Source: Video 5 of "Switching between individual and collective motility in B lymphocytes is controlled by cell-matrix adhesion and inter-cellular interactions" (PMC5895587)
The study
The authors film human JY B cells (an EBV-transformed line) on surfaces coated with collagen IV or fibronectin, at low or high density, and test how actin inhibitors affect their behaviour.

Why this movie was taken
To watch cell encounters at high density under inhibitors. Cells express LifeAct-GFP, which labels actin. The opening card reads collagen IV, Y27 treatment (Y27632, 10 µM, blocks ROCK1-dependent actomyosin contractility). The text also cites this video for fibronectin, and the related experiments use CK869 (50 µM, blocks Arp2/3-dependent actin branching), so further segments with their own cards may follow; which condition the last frame shows is unsure. Four panels: brightfield (top left), LifeAct widefield (green, top right), LifeAct TIRF (magenta/purple, actin at the contact with the surface, bottom left), green and magenta overlay (bottom right). Recording length on the card 10 min; live videos were taken every 10 s. 100x objective; scale bar 10 µm. No running clock is visible in the frames seen.

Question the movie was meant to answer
How do treated cells contact the surface, extend protrusions and behave when they meet neighbours?

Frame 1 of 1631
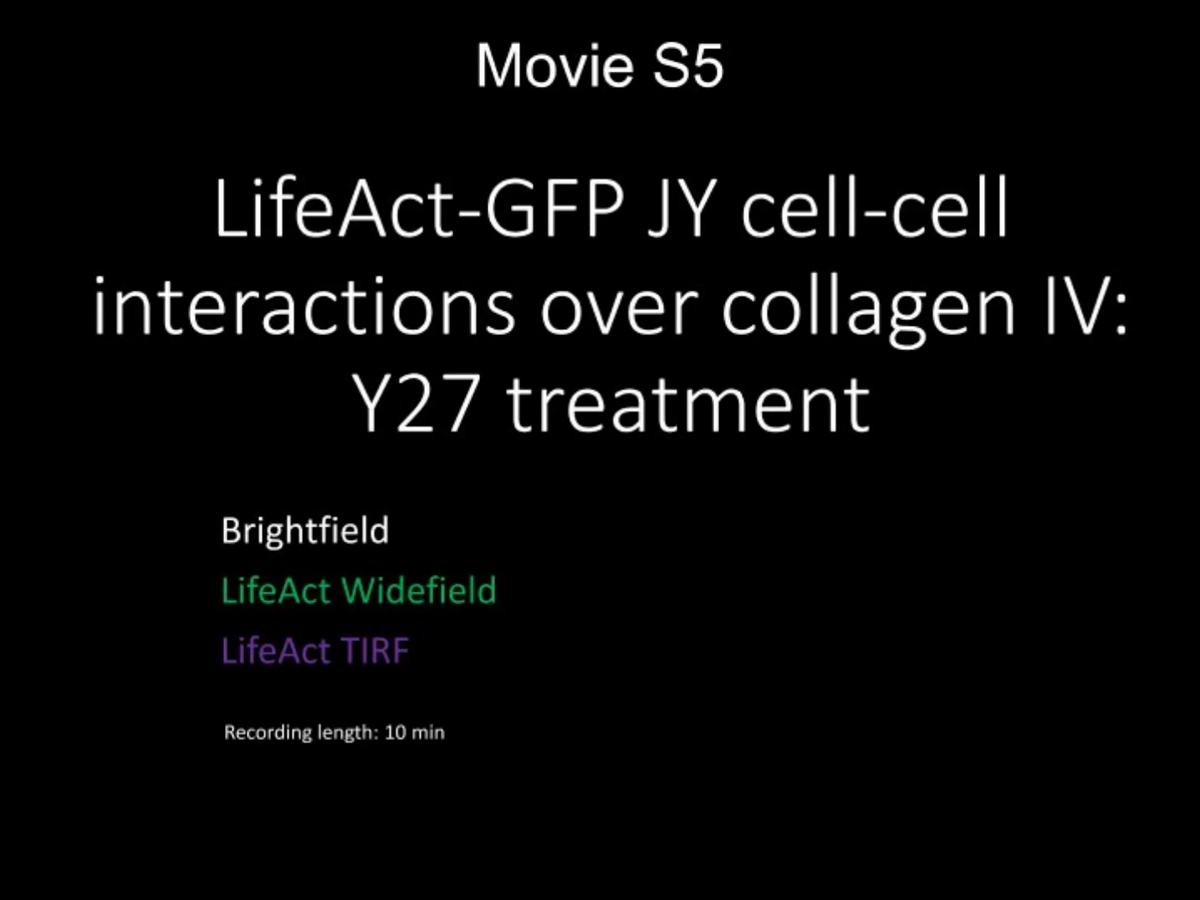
The system is a crowd of human JY B cells, an EBV-transformed line, meeting one another on collagen IV, a basement-membrane protein that lymphocytes grip through integrins. In motile lymphocytes generally, Arp2/3 builds branched actin that pushes the front outward, while ROCK activates myosin II, largely by keeping its light chain phosphorylated, so that the cortex contracts, the cell body moves forward and the rear lets go. EBV-transformed B cells also tend to clump, mainly through LFA-1 binding ICAM-1, so a neighbour can compete with the matrix as something to hold.

Here Y27632 blocks ROCK, removing much of the contractile half of that balance while leaving Arp2/3 free to act. If contraction is what retracts tails and separates cells, treated cells should probably keep long, poorly retracted protrusions and stay tethered after meeting. LifeAct-GFP reports filamentous actin: widefield shows it through the cell, and TIRF only within roughly 100–200 nm of the surface, so comparing them separates protrusions that touch the matrix from those held above it.

No cell is visible yet; this frame is the card naming collagen IV, Y27 treatment and a 10 min recording, so the cells' shape, adhesion and contacts remain unknown.

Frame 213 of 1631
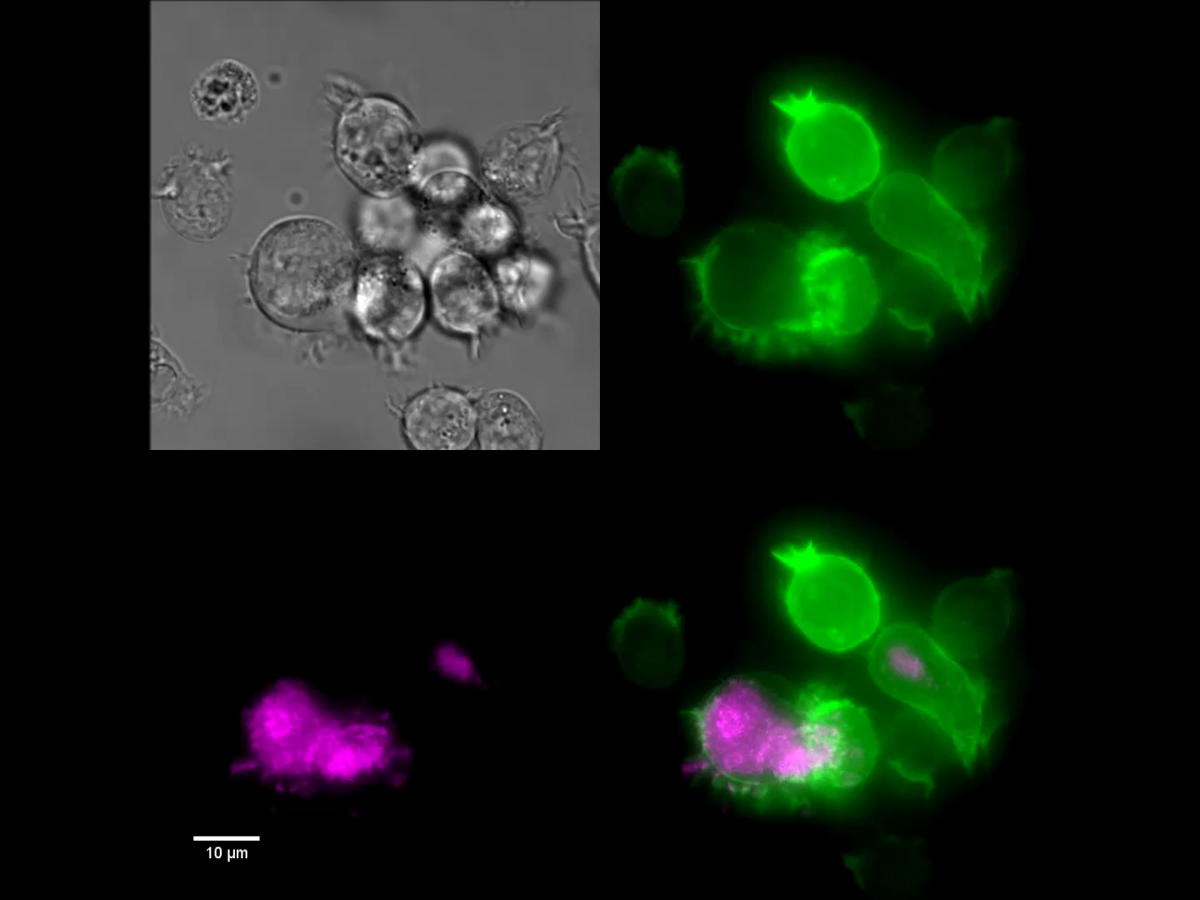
The treated B cells are held together in a cluster, some lifted out of focus above others, so neighbours share the job of anchoring with the collagen IV. TIRF shows how unequal the matrix contact is. The large cell and the neighbour pressed against it share a broad actin-rich footprint, while the elongated cell touches through a patch only about 5 µm long. The rounded cell with the strongest widefield LifeAct has no visible TIRF footprint, so low reporter expression cannot easily explain the gap; it is probably held up largely by its neighbours.

Actin still assembles into spiky tufts with ROCK blocked, as expected if Arp2/3 or formins remain active. Many tufts point away from the cluster, and that rounded cell's lies mostly above the TIRF layer. Whether they are fronts or unretracted rears needs motion. Actin is also concentrated where the footprint-sharing pair meets, perhaps reinforcing adhesion, though overlapping cells would add signal. Very long tails, predicted earlier, are not evident yet.

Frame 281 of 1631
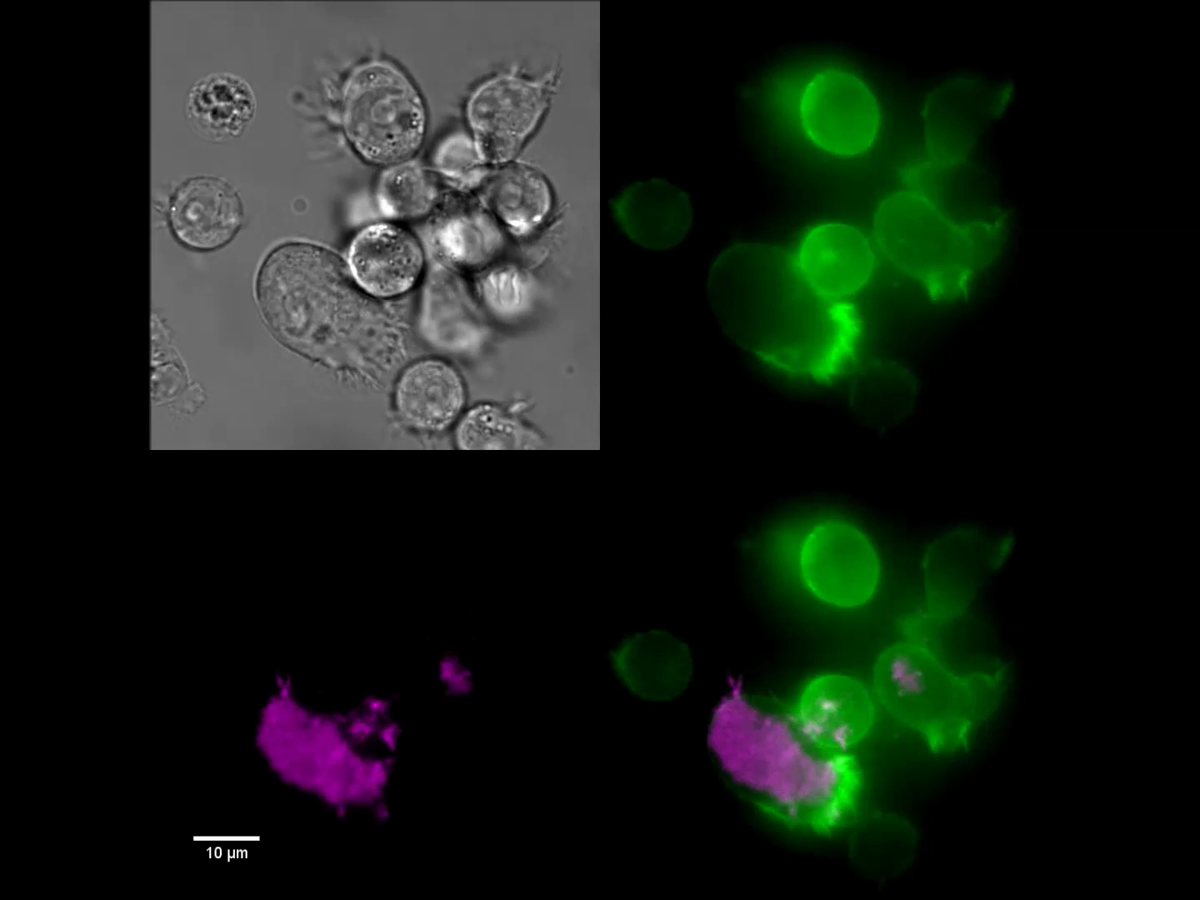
The treated cells keep polarizing and moving their protrusive zones with ROCK blocked. The large cell narrows its LifeAct-rich spiky rim from a broad arc to one end and stretches that way, beneath or beside its round neighbour. Its opposite edge turns smooth and follows less far, leaving a small forked TIRF remnant, probably retraction fibres. The spiky edge is therefore its front, and the lagging rear would suit weakened contractility, though some retraction persists.

The brightest cell first shifts its tuft from one flank over its outer side to the other, then builds a second tuft back on the first flank. The two coexist for somewhat under a minute before the older one fades, so the cell runs competing protrusive zones rather than settling on one front; by the end neither is in focus. A small TIRF footprint beneath its body flickers, holds for about a minute and then vanishes; the tufts themselves barely enter the TIRF layer. The cell thus probes the collagen briefly yet stays beside the cluster.

The earlier "shared footprint" looks mostly like the large cell's own advancing edge, since the neighbour now shows only separate patches, weakening the case for a reinforced junction.

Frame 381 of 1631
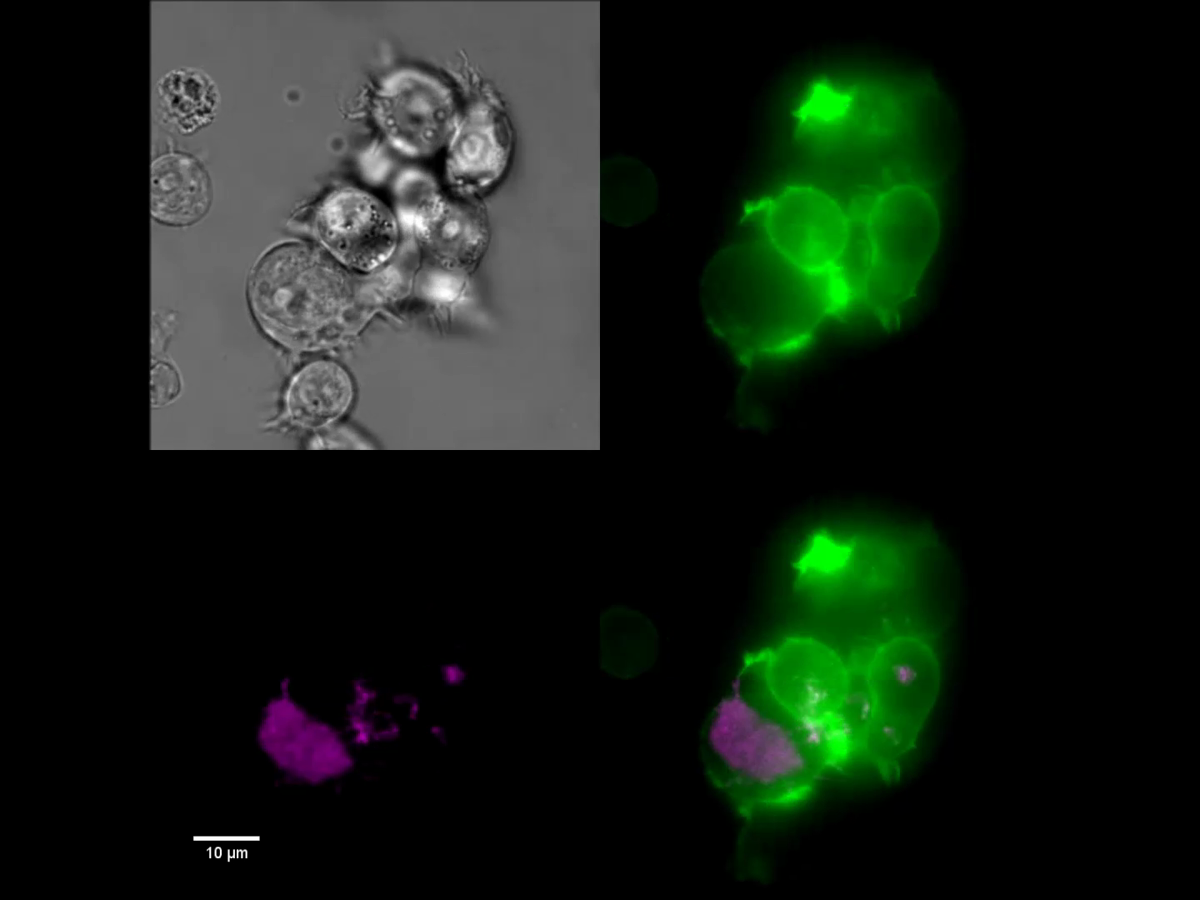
The treated large cell loses its advance: it draws its leading end back and rounds up while the opposite end stays put. Its TIRF footprint shortens from the formerly spiky end, whereas the forked remnant hardly moves, so the earlier front was temporary and the rear never released. Blocking ROCK thus leaves some retraction possible, but the cell doesn't convert protrusion into net travel, perhaps because rear adhesions hold.

Its round neighbour shifts several micrometres toward its outer side and extends a LifeAct-rich protrusion there late on, while fragmented TIRF contacts stay behind, so protrusion can lead without a broad footprint. The brightest cell keeps remodelling its tuft, but its body blurs as it rises or tilts off the focal plane.

The cluster compacts rather than disperses, as a lifted cell settles beside the brightest one. A dim round cell slides about 15 µm past the large cell and ends joined to it by a thin LifeAct-rich bridge. Cell-cell adhesion probably outcompetes the patchy collagen grip, although drift of loose cells may contribute.

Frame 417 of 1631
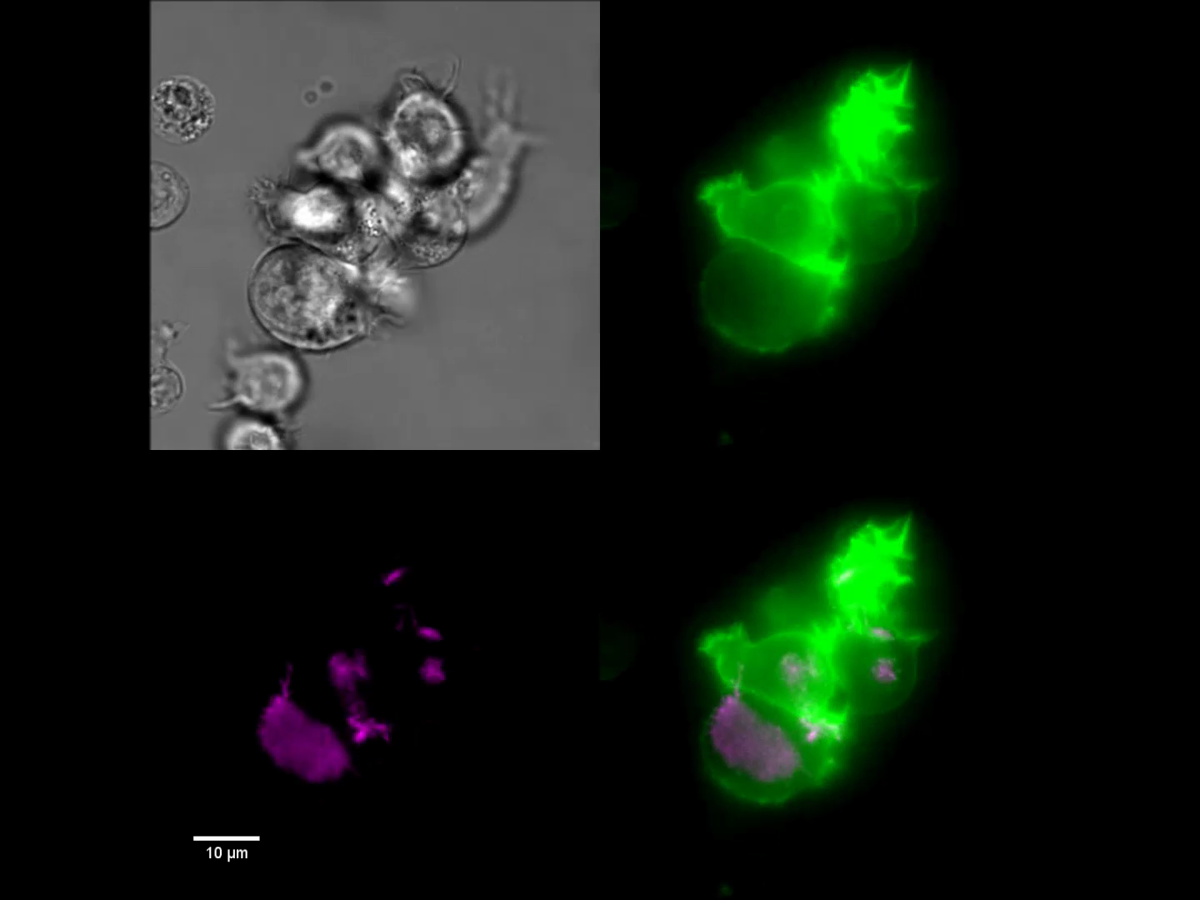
The treated cells keep building and redirecting protrusions, yet the cluster holds together. The brightest cell's LifeAct-rich tuft moves around its body and spreads from a compact patch into a broad array of long spikes. Only tiny TIRF spots lie beneath it, so most of this actin probably explores above the collagen. The round neighbour first loses its small outer protrusion, then regrows a larger one, stretching into a stalk with a spiky end. That tip stays out of TIRF while a patch consolidates under the body, so protrusion is still not led by matrix grip.

The elongated cell withdraws its far end and rounds up over its persistent footprint, another sign that some retraction survives ROCK inhibition. Another cell, barely labelled, sends long branched processes outward.

The large cell's footprint stays fixed, but actin now lines its border with the neighbour, modestly reviving the reinforced-contact idea. The dim cell shifts about 8 µm and leaves focus, its bridge no longer visible, so that tether may have been temporary.

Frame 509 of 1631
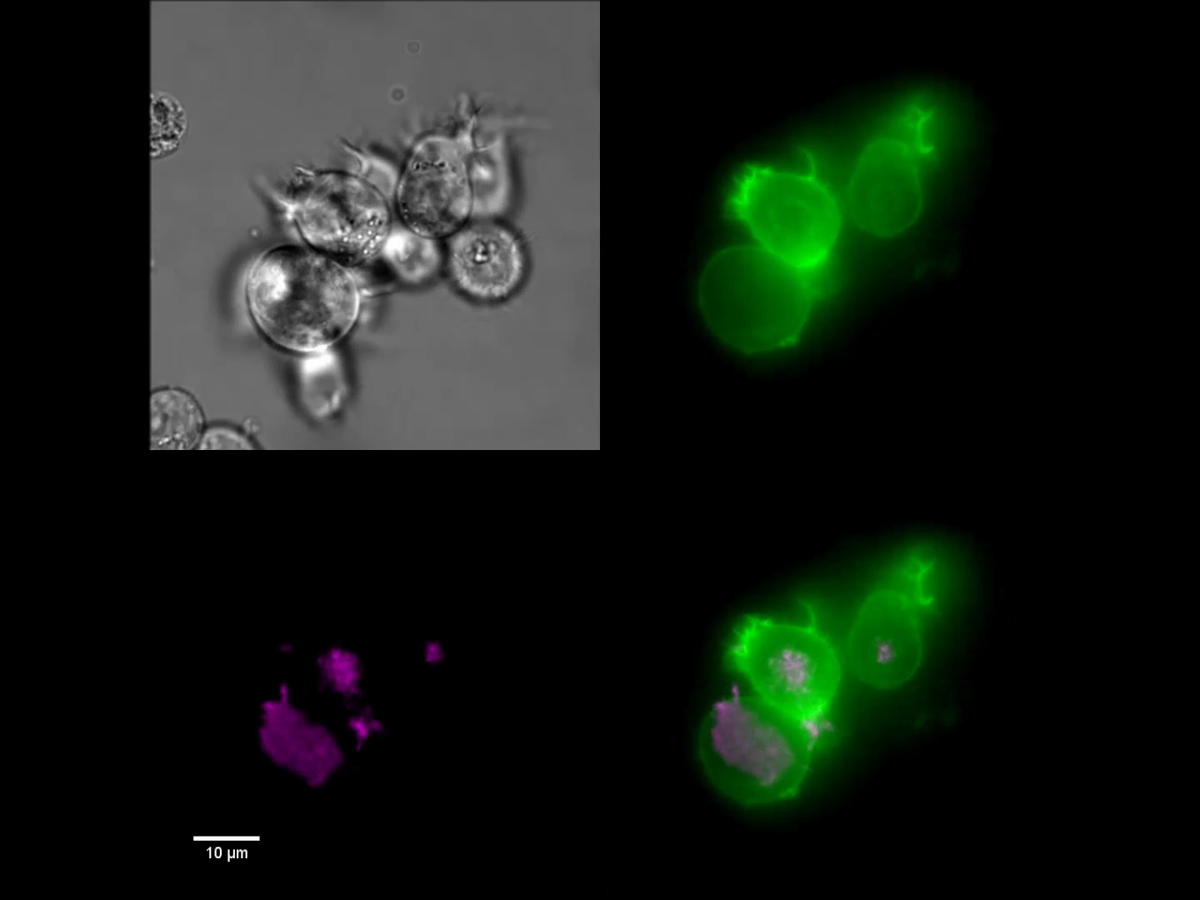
The treated cluster rearranges by cells rolling or climbing over one another while most matrix contacts barely move. The brightest cell is the exception: within about half a minute its tiny TIRF spots grow into a bright patch about 7 µm long, so its LifeAct-rich tuft does reach the collagen. The patch then breaks up and is gone roughly a minute after it formed, making this a strong but short-lived grip. The cell next shifts outward and out of focus, so its widefield dimming probably reflects lifting rather than actin loss.

The formerly elongated cell shows a LifeAct tuft that sweeps across its outer side and becomes a branched process as the body tapers. Its footprint briefly lengthens, then shrinks to a small patch under the body: this protrusion works mostly off the collagen. The round neighbour absorbs its stalk into its body and keeps a spiky tuft, while its central TIRF patch fragments and regrows. The barely labelled cell withdraws its branched processes and rounds up, so considerable shape recovery remains despite ROCK inhibition. The large cell stays planted on its footprint.

Beyond this core, the dim cell that had been bridged to the large cell moves some 14 µm away, so contact doesn't always lead to lasting attachment, though drift could contribute.

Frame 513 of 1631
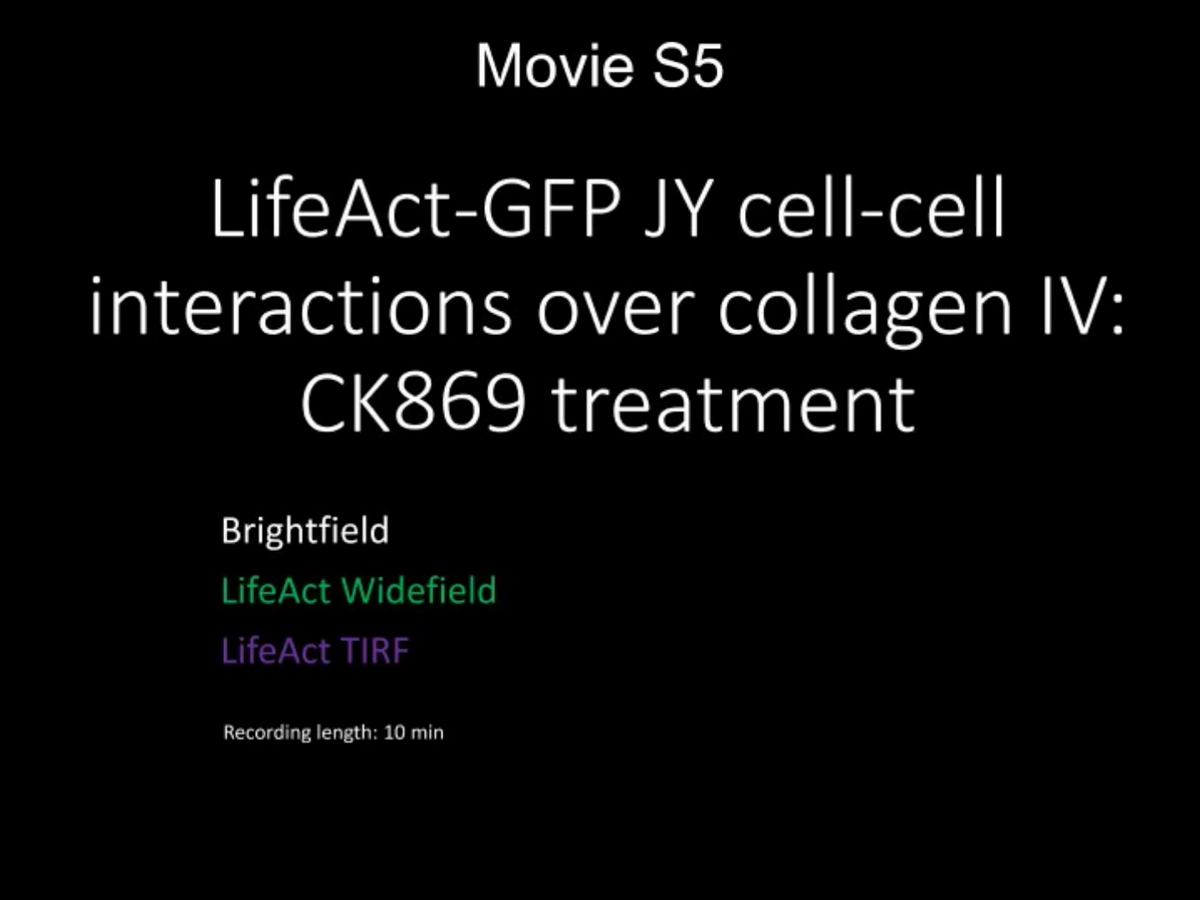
The experiment now swaps which half of the actin machinery is disabled. The card announces JY cells on collagen IV again, but treated with CK869, so Arp2/3 branching is blocked while ROCK remains free to drive myosin contraction. CK869 binds the Arp2/3 complex and stops it adopting its active, branch-forming shape; formins can still build unbranched filaments.

This tests a question the ROCK-blocked cells left open: what built their spiky, wandering tufts? If those needed Arp2/3, they should shrink or vanish here. If spikes persist, formins become the likelier source. With contraction intact and branched protrusion weakened, cells will probably be rounder, perhaps blebbing, with smaller TIRF footprints. Clustering may still persist, because LFA-1–ICAM-1 adhesion doesn't strictly require broad protrusions.

No treated cell is visible yet, and any comparison will be between different fields of cells rather than the same cells switching drugs.

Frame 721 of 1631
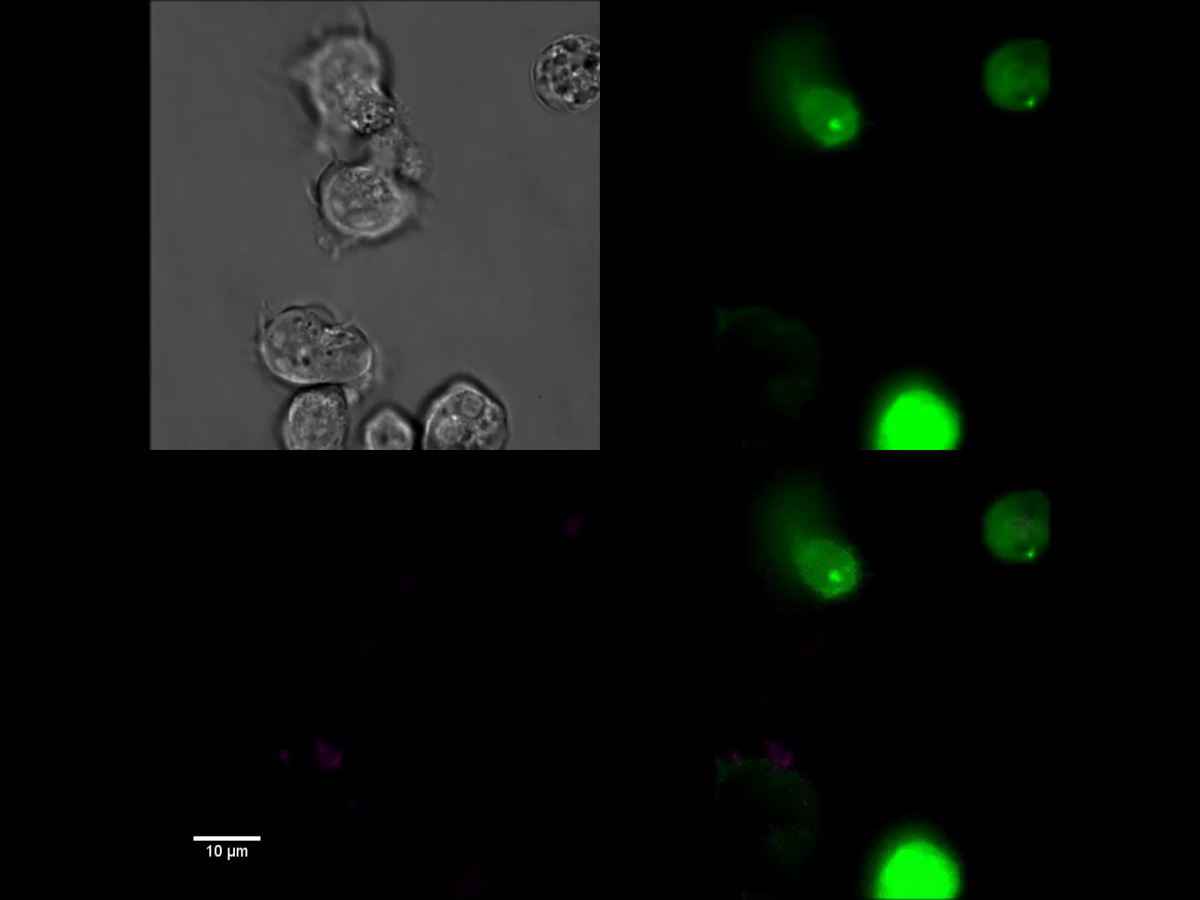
The CK869-treated cells still join neighbours while gripping the collagen IV only weakly. Most sit in pairs or a chain, with one large cell lifted out of focus over a granular partner, so clustering survives as expected.

The brightest cell has almost no TIRF footprint, so its actin is probably held above the matrix. By contrast, the dim oval cell makes the clearest contacts, two small patches along one edge. Footprints look smaller than the large ROCK-blocked cell's, though these are different cells.

In the granular cell and the isolated round cell, LifeAct is diffuse apart from one compact spot each, with no wandering tuft; the spots could be collapsed actin networks. The isolated cell is smooth and full of vacuole-like inclusions, so it may be unhealthy. Yet thin spikes and frilly margins remain on some neighbours, so Arp2/3 isn't needed for every protrusion, or inhibition is incomplete. Formins probably build the spikes. Clear blebs aren't evident, and motion can't yet be judged.

